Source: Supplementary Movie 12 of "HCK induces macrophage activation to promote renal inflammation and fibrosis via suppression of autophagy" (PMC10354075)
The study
The authors ask what the Src-family kinase HCK does in macrophages in kidney disease, using HCK knockout and HCK inhibitors in cultured macrophages and mouse models.

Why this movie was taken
It is one of four replicate films (9-12) of mouse bone marrow-derived macrophages pretreated with dasatinib, a non-selective HCK inhibitor; other films show wild-type (1-4) and HCK knockout cells (5-8). Cells were suspended in Matrigel in a glass-bottom chamber and imaged live every 3 min for 10 h. Z stacks (30 µm steps) were projected into one plane. No fluorescent marker is described; the single panel shows thresholded 8-bit images, with dark cell outlines and specks on white. The overlay is from ImageJ TrackMate: each circle marks one detected cell, and coloured lines appear to be movement tracks (the legend is cut off here; colour meaning not given). The first 15 images were removed for analysis, which fits the 185 frames here. No clock or scale bar is visible.

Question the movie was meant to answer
How, and how fast, do dasatinib-treated macrophages move within a 3D matrix?

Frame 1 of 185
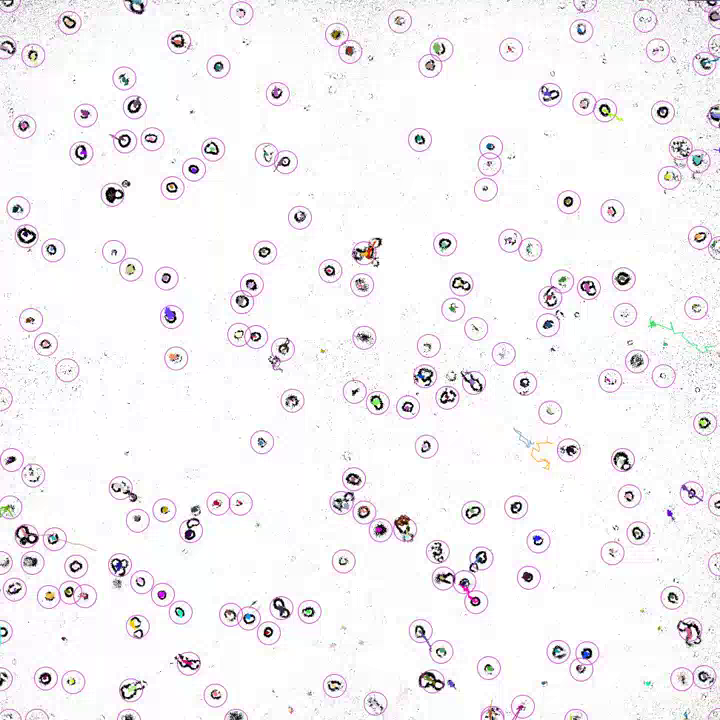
These are mouse bone marrow-derived macrophages embedded in Matrigel, a laminin- and collagen IV-rich basement membrane gel. To travel through it, a macrophage must push out actin-driven protrusions, grip or wedge against the matrix, and pull its body through, sometimes digesting a path with proteases. From other work, Src-family kinases such as HCK relay integrin signals to the actin cytoskeleton, and HCK supports podosome organisation and protease-dependent 3D migration. Dasatinib blocks HCK but also other Src-family kinases, ABL and further targets, so a motility defect here could not be pinned on HCK alone; the knockout films provide that comparison.

At this point, about 45 min into imaging, most cells are compact and rounded, with closed, ring-like outlines and few obvious protrusions. They sit singly or in pairs and small groups, and only a few are elongated or irregular. Fainter, speckled cells probably lie between the widely spaced focal planes. Rounding fits weak matrix engagement, but recently embedded macrophages can also look this way without drug.

Long tracks already appear, so the overlay probably shows whole-movie paths. Most stay within one cell's footprint and only a few extend several cell diameters, hinting at largely confined movement that later frames must test.

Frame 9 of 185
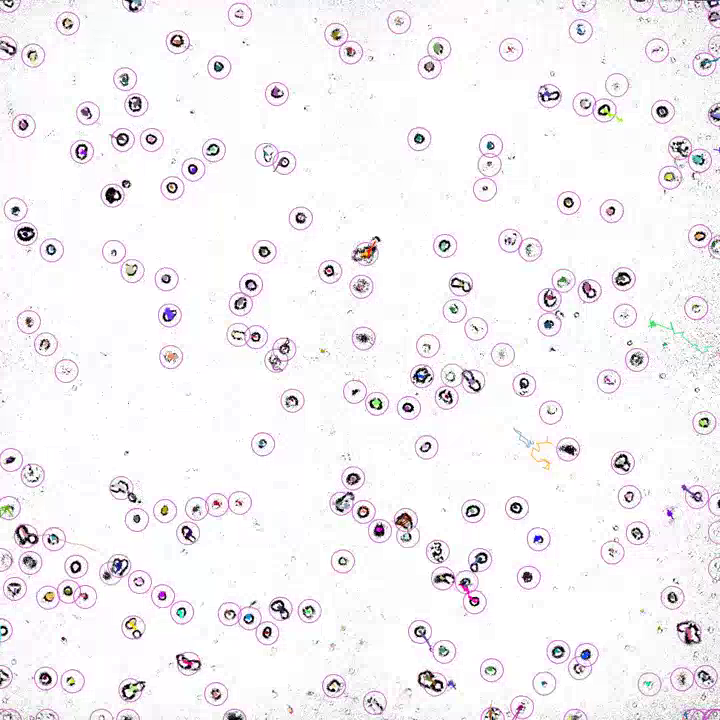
Over these 24 minutes the macrophages change shape without travelling: nearly every cell stays within about a cell diameter of where it was, and most keep their compact, rounded outlines. The machinery for deforming the cell cortex is evidently not shut down. The irregular cell at the centre of the upper field loses and regains its lower arm within minutes before ending with it withdrawn, so this is a fast, reversible protrusion and not a steady consolidation. In the lower left, two adjoining ring-like profiles come together about two thirds of the way through and stay as one elongated outline. This could be a protrusion retracting, or two cells pressing together or overlapping in the projection; it does not establish fusion. Close by, a blurred, speckled cell slides partway around a three-lobed macrophage without leaving it.

Probably actomyosin still remodels these cells, but protrusions are not converted into enough grip or matrix clearance to move the body. Dense Matrigel alone could also hold them, so the drug's role needs the wild-type comparison.

The tracks remain unchanged, including long ones with no cell on them, supporting whole-movie paths. Newly circled cells mostly reflect uneven detection, not arrivals.

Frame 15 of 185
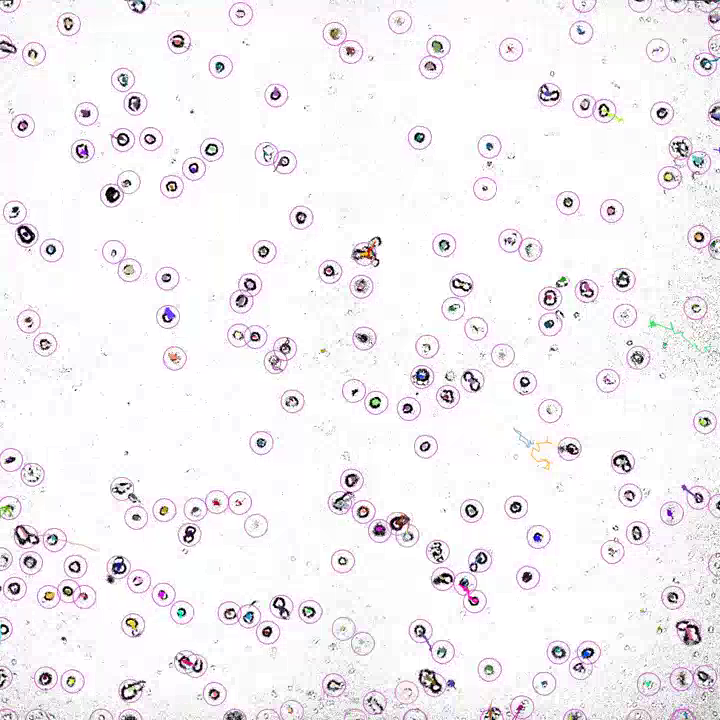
The motile minority of macrophages is cycling through protrusion and retraction rather than migrating. The irregular cell in the upper centre extends its lower arm again over these 18 minutes and ends three-pronged, yet its body stays put. Such an arm comes and goes within about 6 to 12 minutes, so its appearance at any moment says little about direction. In the lower left, a small cell runs through irregular, curved and two-lobed outlines, changing from one 3-min image to the next without leaving its place. A larger cell below the centre begins to swing its bulk around its pocket, to one side, then above, then to the other, by less than its own width. Near the right edge, a small cell reaches the outer end of a straight drawn track, then starts back.

Actin assembly and cortical contraction probably persist under dasatinib, while the arms fail to hold adhesions long enough to pull the body forward. Arms probing pores too tight to enter would look the same.

Most other macrophages remain rounded and stationary, so confinement is still the rule.

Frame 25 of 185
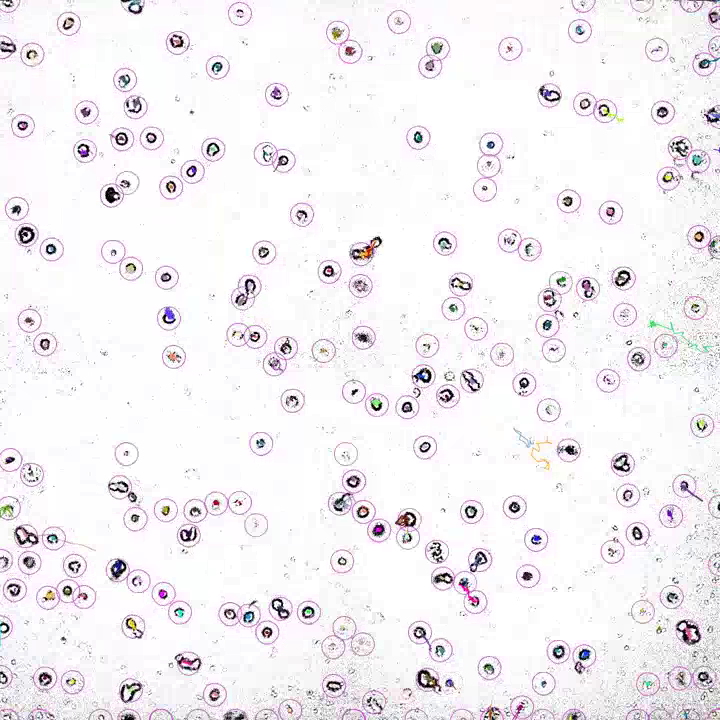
The larger macrophage below the centre is not merely leaning back and forth; it circles in its pocket. Its bulk passes from one side over the top to the other side and underneath about once every 12 minutes through these 30 minutes, swinging by roughly half its width, while its neighbours hardly shift. Images 3 min apart sample each turn only about four times, so a faster true cycle is possible. A protrusion or wave of contraction travelling around the cortex probably drives it: the force is ample, but its direction does not persist.

Near the right edge, one small cell really does travel. Within the first 6 minutes it stretches along an already drawn path and gathers itself nearly two cell diameters away, leaving nothing behind. Extension and rear retraction can therefore be coupled over a short distance under dasatinib, perhaps along an existing gap in the gel.

The irregular cell in the upper centre withdraws, re-extends and again loses its lower prong, ending two-lobed. In the lower left, the blurred, speckled cell presses against or overlaps the three-lobed macrophage, and the pair shortens into an oval. Nearly all other cells remain confined.

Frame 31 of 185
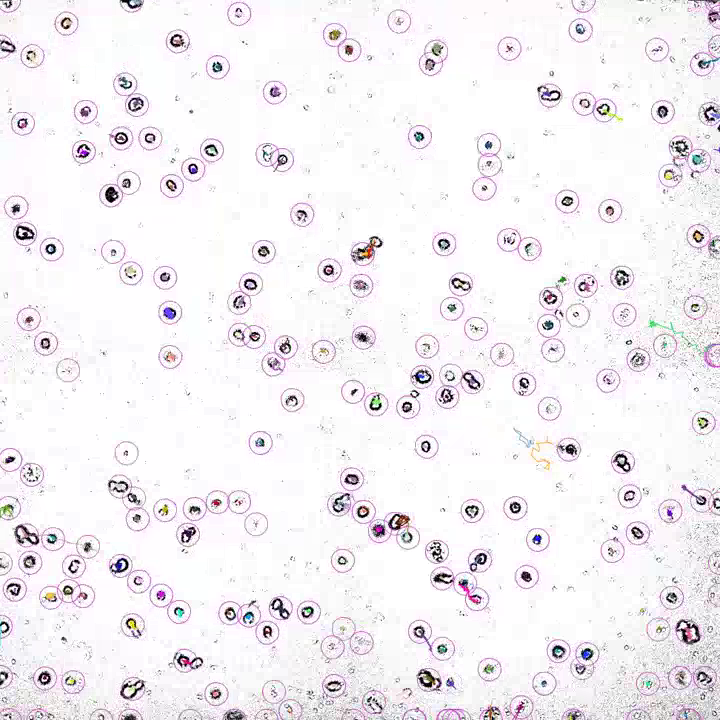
A blurred, speckled macrophage breaks away and travels while most of its neighbours stay in their pockets. Until now it had stayed against the three-lobed cell in the lower left. About 9 minutes into this 18-min interval it comes free, and by the end it lies more than two cell diameters away, with apparently cell-free gel between them. Its blur probably means that it lies at another depth, perhaps near a surface or in softer gel, so its freedom need not be available to the others.

The larger cell below the centre keeps circling in its pocket about once every 12 minutes, leaning toward its lower-left neighbour each time but never leaving. Actin turnover and contraction are therefore probably not limiting for it; what is missing is stable grip, a persistent front, or space in the gel.

Near the right edge, the small cell that had moved along its path stretches again and returns to the outer end within about 6 minutes. It shuttles between two sites, which suggests a ready-made channel or two favoured holds. The upper-centre irregular cell keeps its two-lobed form, and most macrophages remain confined.

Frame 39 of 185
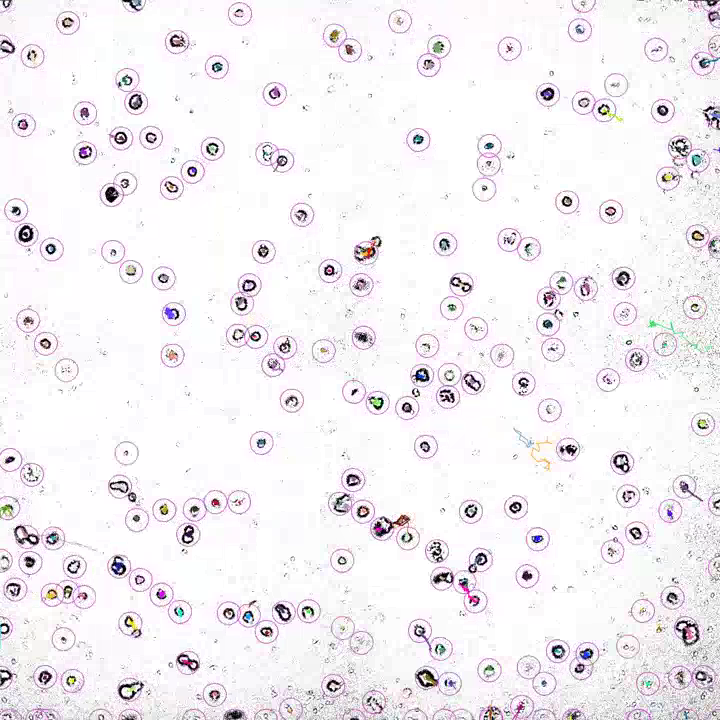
Two macrophages now turn shape change into displacement. The larger cell below the centre, which had been circling beside its lower-left neighbour, makes lasting contact about two thirds of the way through these 24 minutes, stretches across, then draws its rear in. It ends as one bulky profile with that neighbour, leaving its former place empty. Protrusion, purchase and rear retraction can thus still be coupled under dasatinib. The neighbour's surface, or a gap already opened in the gel, may have offered better grip than intact Matrigel. Overlap, adhesion, engulfment and fusion would look alike in this projection.

The blurred, speckled cell in the lower left moves farther and faster. It crosses about three to four cell diameters along a nearly straight path and reaches a small rounded cell, over or against which it ends. A steady course at this speed fits active crawling better than random drift, and nearby cells do not move with it. Its different focus leaves open that it passes above or below that cell.

A two-lobed cell in the upper right rounds up within about 9 minutes, and the right-edge cell shuttles back to its inner site. Most others stay confined.

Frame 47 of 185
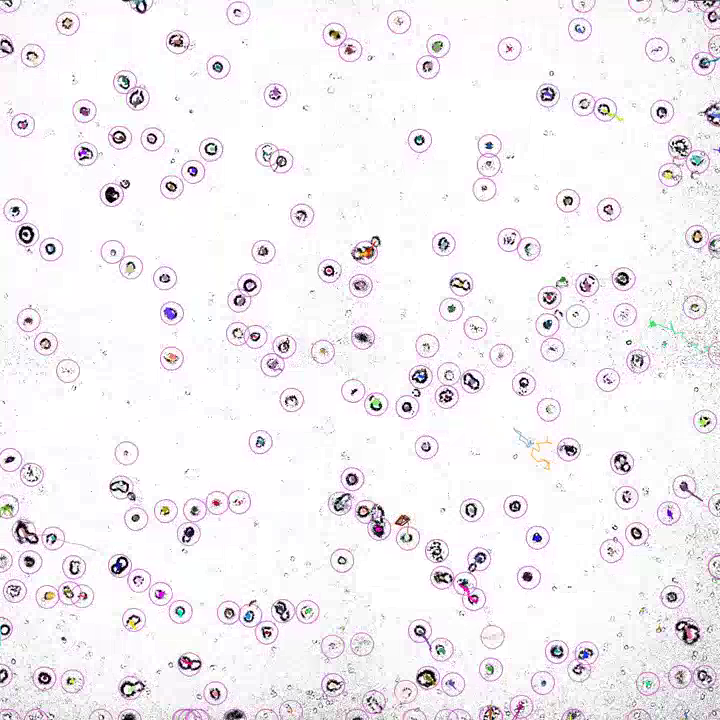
The macrophage that had reached its neighbour below the centre does not stop there. Over these 24 minutes its bulk shifts from the neighbour's upper right to its upper side, drawing out into an upright body that ends close to the next cell in the row. The neighbour stays put as a compact, dark lower part, so completed engulfment or fusion now looks less likely than one cell crawling over or around another. Its path follows cell surfaces, which fits the idea that a neighbour, or gel already loosened around it, offers easier passage than intact Matrigel.

The blurred, speckled cell in the lower left does much the same. Within about 9 minutes it leaves the small rounded cell, which remains behind unchanged, and crosses to the neighbouring two-lobed macrophage, then works along its upper side to the far end. Two travellers moving from cell to cell strengthens the case for contact guidance, though lost depth means that neither contact is proven.

Elsewhere macrophages still deform in place: the upper-centre irregular cell barely changes, and a lower-left cell changes outline repeatedly without leaving. Travel remains a rare exception, so contractile activity alone is a poor predictor of migration.

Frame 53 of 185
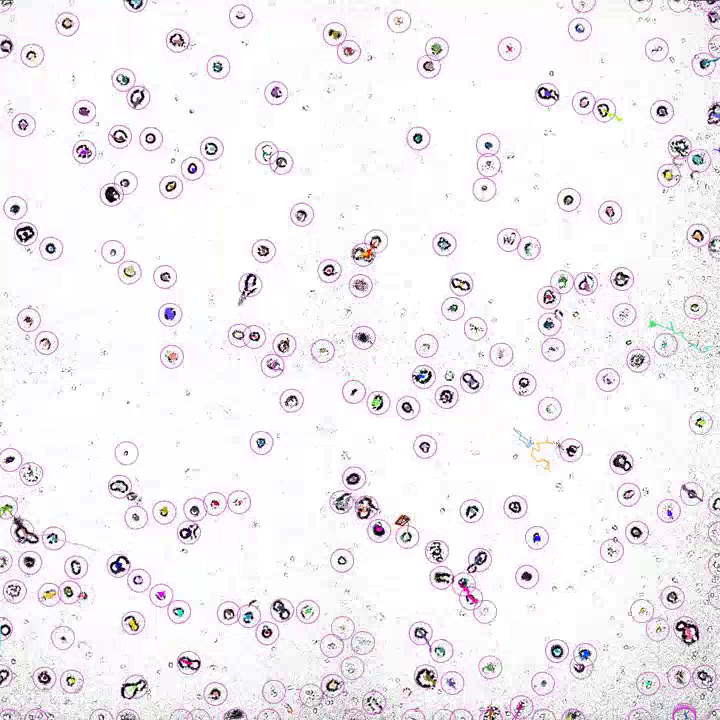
The travelling macrophage below the centre now passes from one neighbour to the next. Within about 6 minutes its upright body arches toward the next cell up the row, and by about 9 minutes its rear has let go of the first neighbour, which remains as a separate compact ring. That clean release rules against completed engulfment or fusion with the first cell and supports crawling over or around it. Front extension, attachment and rear detachment can therefore still follow one another quickly under dasatinib, at least between adjoining cells.

Left of centre, the lower cell of a rounded pair leans toward its partner, and in the last 6 minutes the two profiles become one elongated body, with only a drawn track left at the lower cell's former place. Either that cell has moved up against its partner or the two now overlap; the projection cannot tell which.

The blurred, speckled traveller in the lower left lingers at the far tip of the two-lobed cell, ending as a small cap that points toward the next cell at the field's edge. The upper-right cell that had rounded up is irregular and lobed again. Most other macrophages remain confined.

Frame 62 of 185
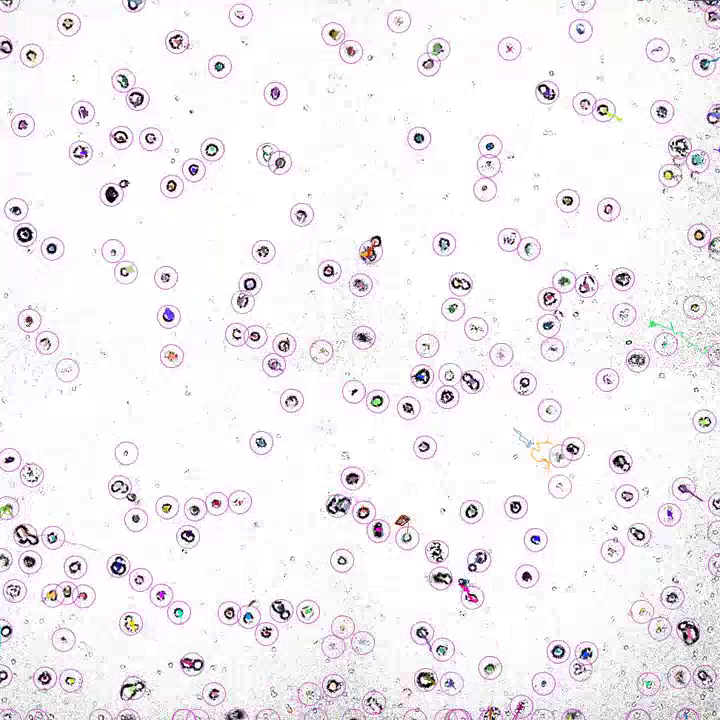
The travelling macrophage below the centre keeps using its neighbours as stepping stones. Over these 27 minutes it leaves the second cell in the row, which stays behind as a compact ring, and shifts to the paler, speckled cell beside it. It passes through an elongated, bridging shape, then shortens into one bulky profile over or against this third cell. Three successive contacts make persistent crawling more likely than a chance spring-back. Residual grip on cell surfaces, or softened gel around them, could guide it; the projection cannot separate these.

The blurred traveller in the lower left takes its last visible step. In about 6 minutes it crosses from the two-lobed cell to the cell at the field's edge, and soon afterwards it disappears there, probably by leaving the field. In roughly 80 minutes it has gone about ten cell diameters, so fast movement is still possible under dasatinib for at least one cell.

Left of centre, the united pair draws out and parts into separate rings near their original places, so the approach was reversible. The right-edge cell makes another brief trip out and back. Most other macrophages remain confined.

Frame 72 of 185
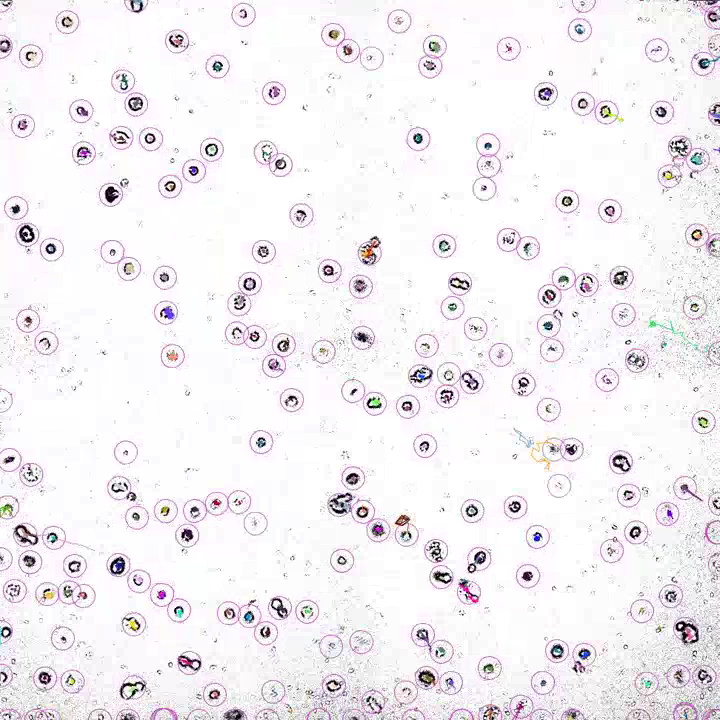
The travelling macrophage below the centre has stopped advancing. It spends these 30 minutes reshaping over or against the third cell, a bulky, irregular profile that never reaches another neighbour. Its crawling therefore comes in bouts: probably the front lost direction, or the gel beyond offers no easy path. Overlap still hides whether it grips, wraps or merely lies above that cell.

A clearer contraction cycle runs in a compact macrophage well to its left. It changes lobes in almost every image, draws out into a slender body about 20 minutes in, and gathers back into a small dense form within roughly 9 minutes, almost in place. This suggests that cortical contraction remains strong under dasatinib and that the extended end was weakly anchored, although a confining gel could also push it back.

A slower advance begins to the right of the row. The lower of two neighbouring macrophages, rounded until now, elongates toward its upper neighbour, and by the end its profile has shifted out of its old place.

The upper-right cell rounds up again. Most others remain confined.

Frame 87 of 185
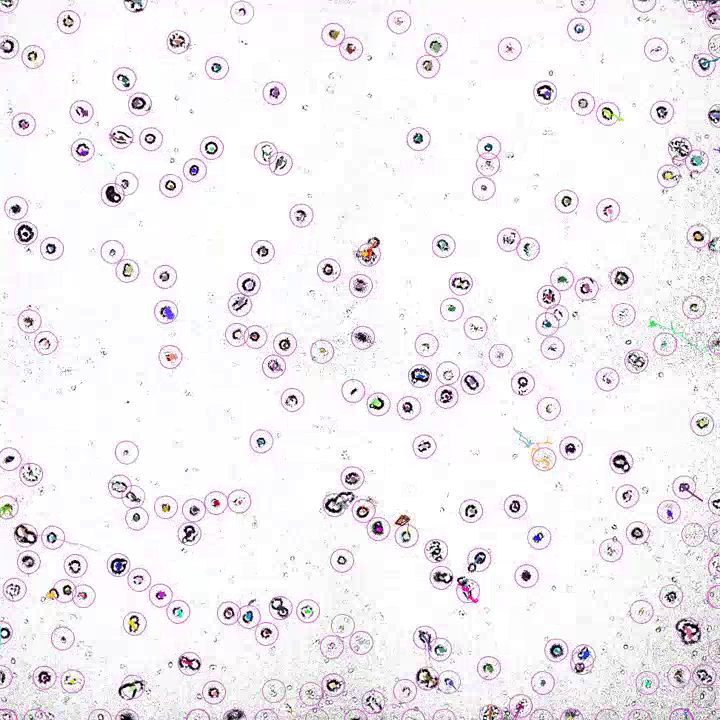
Two rounded macrophages in the upper left now polarise. One lengthens slowly over these 45 minutes, its ring opening into two straighter flanks with fine processes at one end, until it is over a third longer than before. The other changes abruptly, from a closed ring to a pointed spindle within about 12 minutes. Both stay where they are. In other work, macrophages in dense Matrigel move in an adhesive, protease-dependent mesenchymal mode (PMC6167950), so these may be starting to engage the matrix; the outlines alone do not show adhesion.

A faint, speckled cell right of centre drifts about one cell diameter from its dark, stationary neighbour, wavering before moving off around midway. It ends in apparently cell-free gel, so contact with neighbours may not be essential for displacement, though its weak outline makes the path less certain.

The earlier traveller below the centre still has not left the third cell; their joint profile lengthens and ends clearly two-lobed, which fits two cells sliding over each other. To its right, the macrophage that had begun to advance has drawn up against its upper neighbour and the two outlines overlap. Most other macrophages remain confined.

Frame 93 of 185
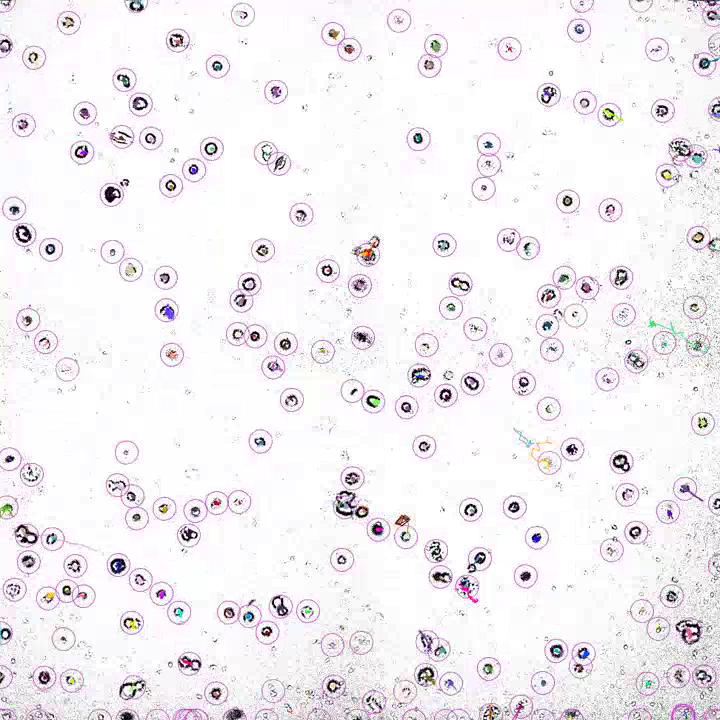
The former traveller below the centre is contracting over or against the third cell rather than setting off again. Over these 18 minutes the diagonal, two-lobed profile they form draws in its outer end. About midway it becomes a broad, irregular body, and it ends as a compact, upright mass pressed close to the next cell in the row. The retraction shows that cortical contractility is still working, probably through actomyosin. Because the gathered mass does not go on to leave, contraction has repositioned it by less than its own width. Two cells sliding into tighter overlap would look the same as one cell rounding up.

The compact macrophage to its left again thickens and changes lobes in place. The faint traveller right of centre shifts only slightly and gains no further distance from its dark neighbour, so its earlier departure has stalled, if the weak outline can be trusted. Both movers therefore look intermittent, and most other macrophages remain confined.

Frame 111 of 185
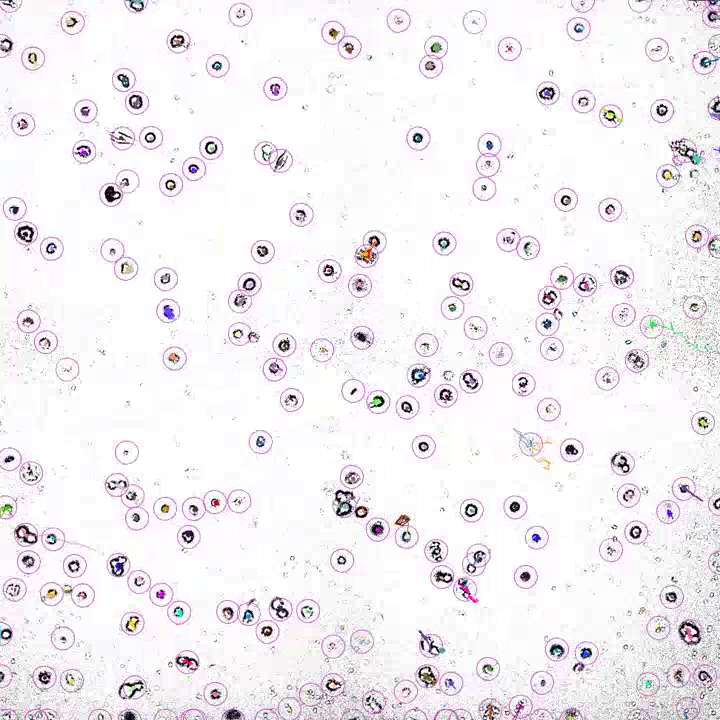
Near the bottom, a macrophage makes the longest cell-to-cell reach so far and then pulls back from it. Within about 12 minutes it extends a narrow column down to a larger cell, touches or overlaps it for roughly 25 minutes, then loses the connection and shortens. Its body shifts down with the column but starts back once released, so contact alone did not anchor it firmly enough to travel. As it shortens, a small round neighbour at its side, which had edged toward it, comes into contact and ends as a second lobe on its flank. Adhesion, early engulfment or overlap could each explain this.

The faint traveller right of centre moves again after its pause. It fades briefly, reappears within about 15 minutes roughly a cell diameter farther from its dark neighbour, goes farther still by 27 minutes, then drifts partway back and lingers. If this is one cell, it can move through cell-free gel but lacks a lasting front.

The two upper-left spindles persist, so their polarity is not a brief flicker. In the upper right, a once-round macrophage with newly ragged edges has begun to creep in one direction. The earlier traveller still reshapes against the third cell, and most others stay confined.

